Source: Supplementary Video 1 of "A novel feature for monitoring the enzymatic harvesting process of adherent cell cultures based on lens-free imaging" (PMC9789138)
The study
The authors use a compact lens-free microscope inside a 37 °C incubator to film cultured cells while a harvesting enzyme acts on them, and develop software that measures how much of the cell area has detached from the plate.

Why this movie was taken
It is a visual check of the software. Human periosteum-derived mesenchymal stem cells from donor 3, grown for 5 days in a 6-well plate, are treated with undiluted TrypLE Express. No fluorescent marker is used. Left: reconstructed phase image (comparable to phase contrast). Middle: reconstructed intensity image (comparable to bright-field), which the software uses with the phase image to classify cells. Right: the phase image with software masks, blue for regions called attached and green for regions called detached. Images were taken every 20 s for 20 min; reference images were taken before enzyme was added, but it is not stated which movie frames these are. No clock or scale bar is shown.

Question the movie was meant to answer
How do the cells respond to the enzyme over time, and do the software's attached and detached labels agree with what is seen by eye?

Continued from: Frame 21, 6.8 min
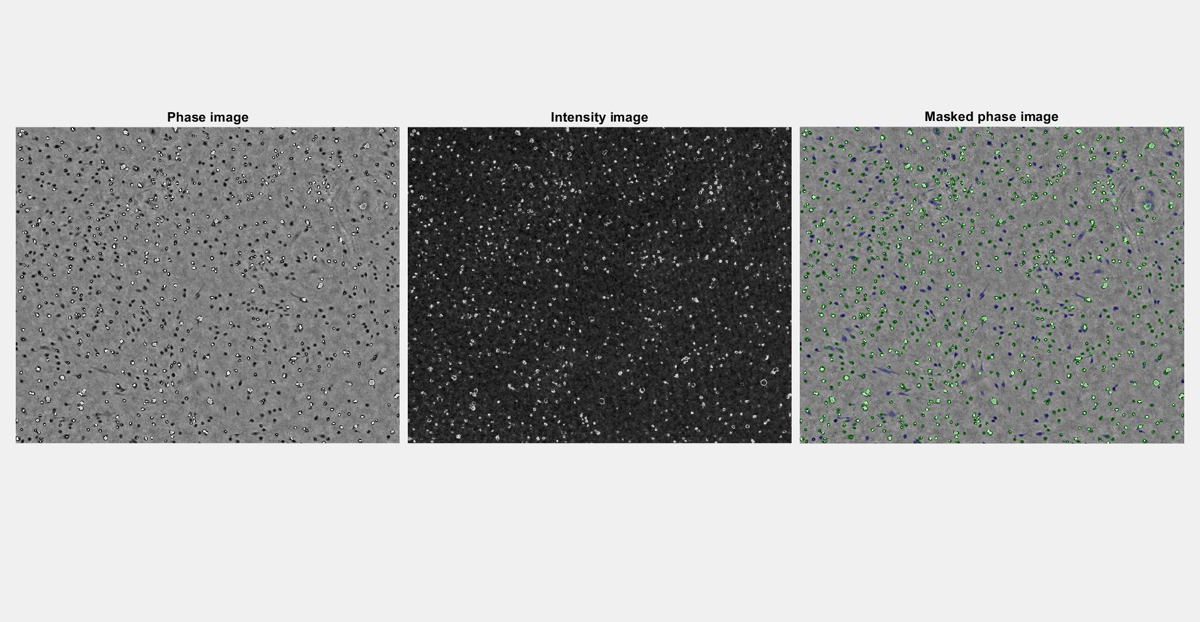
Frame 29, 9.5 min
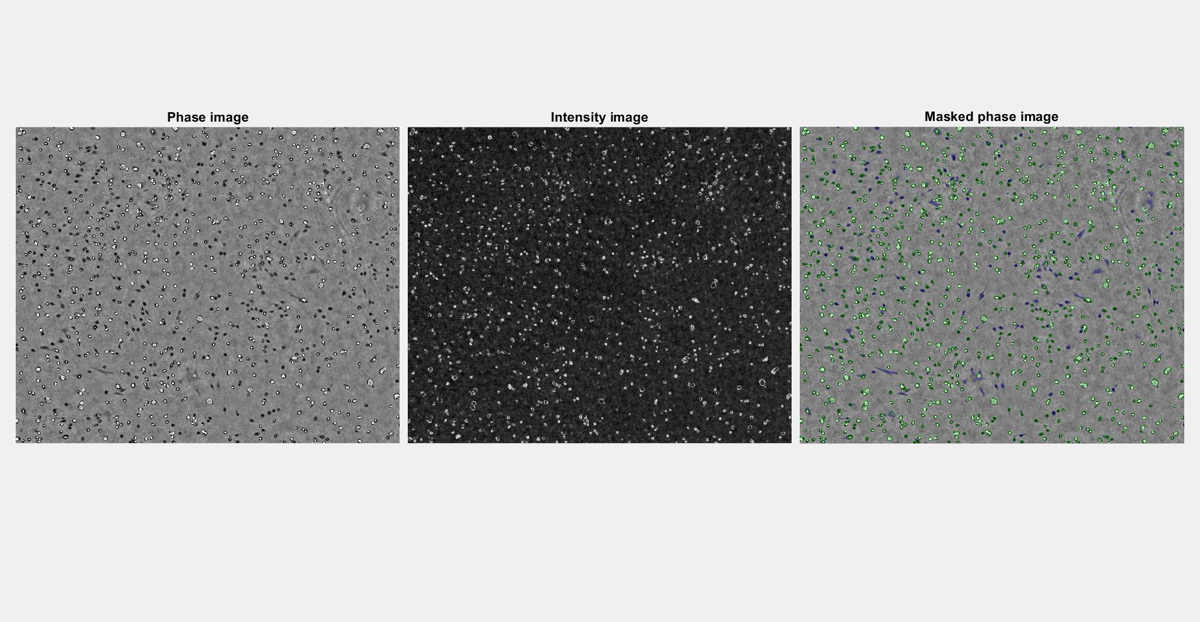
The cells are rounding more steadily again, and one very large, thin cell, or a small joined group, is now visibly pulling itself in. Since 6.8 min its faint corners, lower in the field, have drawn toward one another, leaving a star-shaped body spanning roughly four rounded-cell widths. The whole body has gained contrast, as expected if a wide, thin cell thickens while it retracts. Its edges have just gained attached labels, which probably report this thickening rather than any respreading: the software could not see so thin a cell before.

Elsewhere more cells gain bright centres in phase, many in the lower half, and open into small rings in the intensity image. That fits cortical actomyosin drawing the later cells toward taller spheres as TrypLE trims their remaining contacts, although a slight lift from the plate would look similar. There is no wave of release, and most cells shift by less than half a cell width.

Attached labels fall from about 15% to 9% of the labelled area, remaining on short spindles, on compact dark-centred cells and on the fringed object, which is probably misclassified. Release remains unproven without fluid movement to test it.

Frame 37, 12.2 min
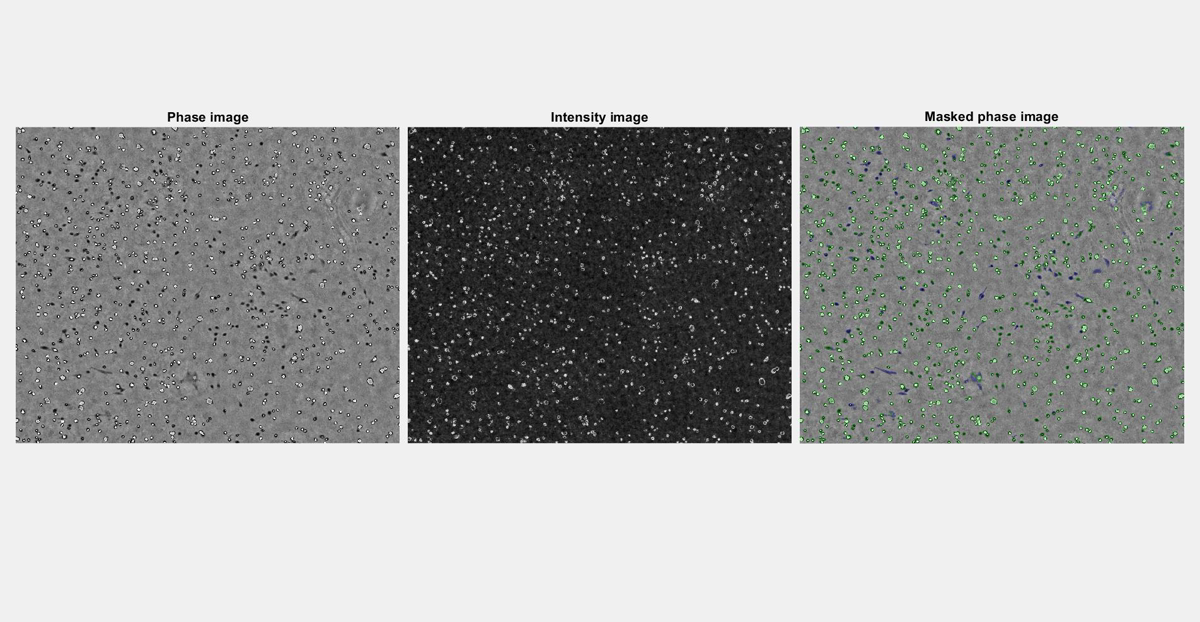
The cells are still rounding slowly, and the very large cell low in the field is the clearest responder. Its corners have been drawn in from roughly four to two and a half rounded-cell widths since 9.5 min, and its centre has darkened. Retraction this slow, in a cell spread so much more widely than its neighbours, probably reflects many more adhesions to cut before tension can gather it. Its attached label, changing outline as the body contracts, is therefore plausible rather than an artefact.

Across the population a few more cells exchange dark phase centres for bright ones, leaving about a third still dark, while points and rings in the intensity image stay about as numerous. Cells are therefore not leaving, and most probably have little spread contact left to lose. Individual cells shift slightly in differing directions, without a common drift, as expected if they recoil toward remaining tethers or roll loosely in still fluid.

Attached labels thin further, from about 9% to 5% of the labelled area, on short spindles, some compact cells and the large retracting cell. Short spindles may keep adhesions or matrix that TrypLE cuts slowly, although damaged cells that cannot contract would also stay elongated. The label on the fringed object still looks wrong. Actual release needs fluid movement to test it.

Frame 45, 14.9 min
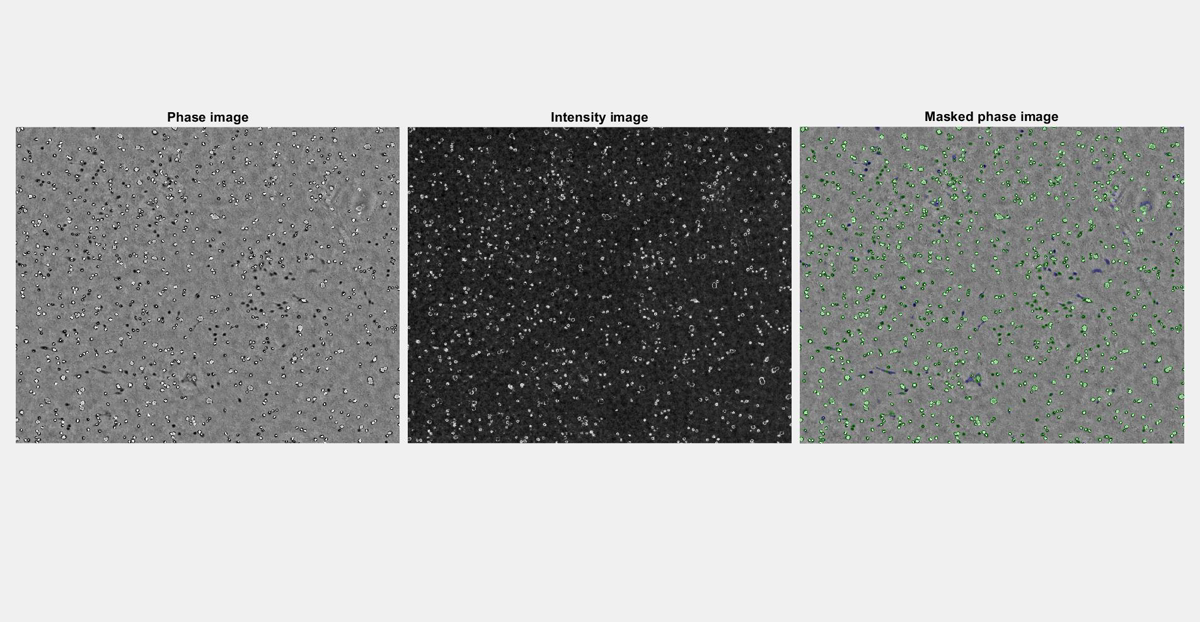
The cells keep rounding slowly, with no cell population visibly leaving in another 2.7 min of enzyme. Points and rings in the intensity image stay equally numerous, while the attached share of the labelled area halves, from about 5% to under 3%, and somewhat fewer cells keep dark phase centres. Cortical tension is probably still finishing the last incompletely rounded cells as TrypLE cuts small residual tethers. The general arrangement persists, although many cells have moved by about half a cell width since 4 min, so they are not fixed rigidly where they rounded.

The very large cell low in the field has contracted again, to about two rounded-cell widths, and for the first time shows bright points in the intensity image, as expected when a thin body gathers into a thick one. Its attached label shrinks while a detached label grows over its centre, so the masks follow a real shape change there. The fringed object keeps an attached label without any such change and remains a probable error.

A few short spindles remain, scattered singly, so resistance looks like a property of individual cells rather than of a region. Their persistence still fits either resistant adhesions or an inability to contract.

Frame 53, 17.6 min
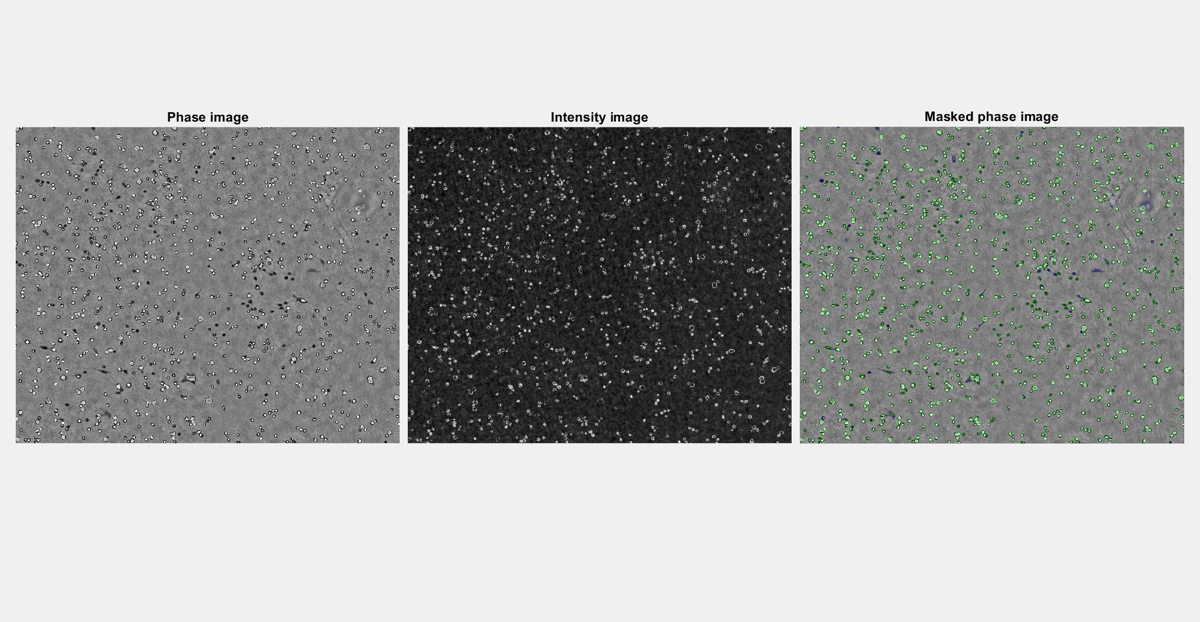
The cells have not stopped changing: another 2.7 min in enzyme leaves fewer with dark phase centres, down from about 30% to 22%, and more with bright ones. That fits cells still becoming taller as TrypLE cuts residual contacts and cortical tension takes up the slack, though a slight lift from the plate would look similar. Points and rings in the intensity image stay about as numerous, so no departure is visible. None of the cells visibly respreads, as expected while the protease keeps adhesions from re-forming.

The very large cell low in the field now looks like a compact, bright body with a few dark tips, and the detached label has taken over most of it. Its late switch shows that a widely spread cell can take many minutes to retract where its neighbours took about one.

A few short spindles persist, so the most resistant or non-contractile cells are barely responding on this timescale. Attached labels fall below 2% of the labelled area and sit on such cells, some compact bodies and the fringed object, so small changes in attached area now say little about adhesion. Neither the masks nor the eye can show whether rounded cells would lift off under flow.

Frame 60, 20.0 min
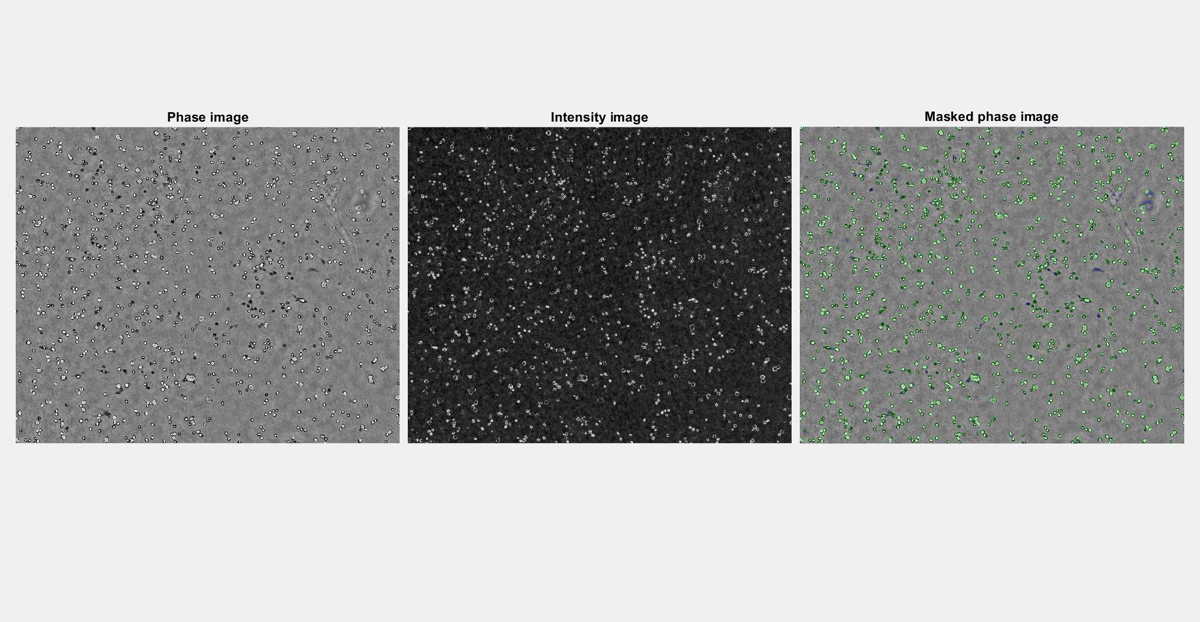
The cells end the movie close to a plateau: another 2.4 min in enzyme brings little new rounding, and no group visibly leaves. About a fifth still have dark phase centres, only slightly fewer than at 17.6 min, and points and rings in the intensity image are nearly as numerous. Most adhesion-driven shape change was over within the first two minutes or so. The slow rounding that followed probably reflects TrypLE trimming residual contacts while cortical tension finished shaping each cell. The very large cell low in the field has ended as a compact, bright clump under a mainly detached label. A few elongated bodies remain, so resistance or failure to contract is confined to rare cells.

The rounded cells keep the same overall spread, but since 4 min a typical one has moved by more than half a cell width, in no shared direction, and touching pairs and chains look slightly more common. Such wandering fits loosely held cells, without proving that any is free.

Attached labels cover just over 1% of the labelled area, and the most conspicuous still sits on the fringed object, a probable artefact. Overall the masks follow the change from thin to light-focusing cells well, but miss thin cell margins and very thin cells. Harvestability would need a flow or tapping test.

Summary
Periosteum-derived stem cells stay spread by balancing actomyosin tension against matrix-bound integrins. At 0.0 min this balance held: thin spindles lay in streams and whorls. Between about 0.3 and 1.0 min most cells collapsed into compact bodies, the left-hand streams slightly later. TrypLE cutting adhesion and matrix proteins probably shifted load onto the surviving anchors, while EDTA, standard in this reagent, probably weakened integrins and cadherins; neither was measured. By about 2 min the fast phase was over and detached labels covered about 83% of the labelled area; this share dipped to 79% around 4 min without visible respreading. The cells then rounded more slowly almost to the end: bodies with dark phase centres fell from about half at 4.1 min to a third at 12.2 min and a fifth at 20.0 min, as expected if cortical tension makes cells taller. One very large, thin cell, or small joined group, retracted over many minutes into a compact clump. Blanks at 3.7 and 6.4 min were lost images; single blank frames also occur in the paper's other movies. Points in the intensity image stayed about as numerous, so no mass departure is visible.

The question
Partly answered. The response is clear: spread cells at 0.0 min, rapid collapse from 0.7 to 1.7 min, slow rounding thereafter, and near-complete rounding at 20.0 min. The labels broadly agree with the eye on spread versus rounded, with detached area rising from about 1% to 26%, 65% and 82% at 0.0, 0.7, 1.0 and 1.7 min, then to about 91% at 9.5 min and 99% at 20.0 min. They follow how strongly a body focuses light much more closely than how elongated it is, so compact cells that focus little light stay labelled attached at 0.7–12.2 min. They also miss thin margins and the very large cell early, and leave an attached label on the fringed object by the fibre. The lost frames give no measurement. Whether "detached" means free is not answered, because a rounded cell can remain tethered or rest loose in still fluid.

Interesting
1. Rounding has a fast and a slow phase with a brief pause between them; the detached-area curve shown for another donor's undiluted movie has a similar shape. Stored tension may drive the first phase, with residual tether cutting and cortical rounding in the second. In HeLa cells detached with Accutase, rounding needs actin and ROCK (PMC10165398); here the mechanism is a guess. Compare TrypLE, EDTA alone and TrypLE with blebbistatin, using live actin and adhesion markers.

2. The time to retract varied from seconds to many minutes. Aligned left-hand streams lagged by about 20 s, a few scattered cells stayed elongated, and the very large cell low in the field shrank from roughly five to under two rounded-cell widths between 6 and 20 min. Spread area, matrix, adhesion strength or poor contractility could explain this. I am fairly sure of the slow retraction, less sure that it is a single cell. Repeat across wells, then stain nuclei, paxillin, fibronectin and viability.

3. Rounded cells are not fixed: between 4.1 and 20.0 min a typical one moved by more than half its width, without a shared drift. Touching neighbours become only slightly more common, so gathering is uncertain. Recoil toward a last tether or loose rolling could explain the wandering; track every cell with focal stacks and gentle flow.

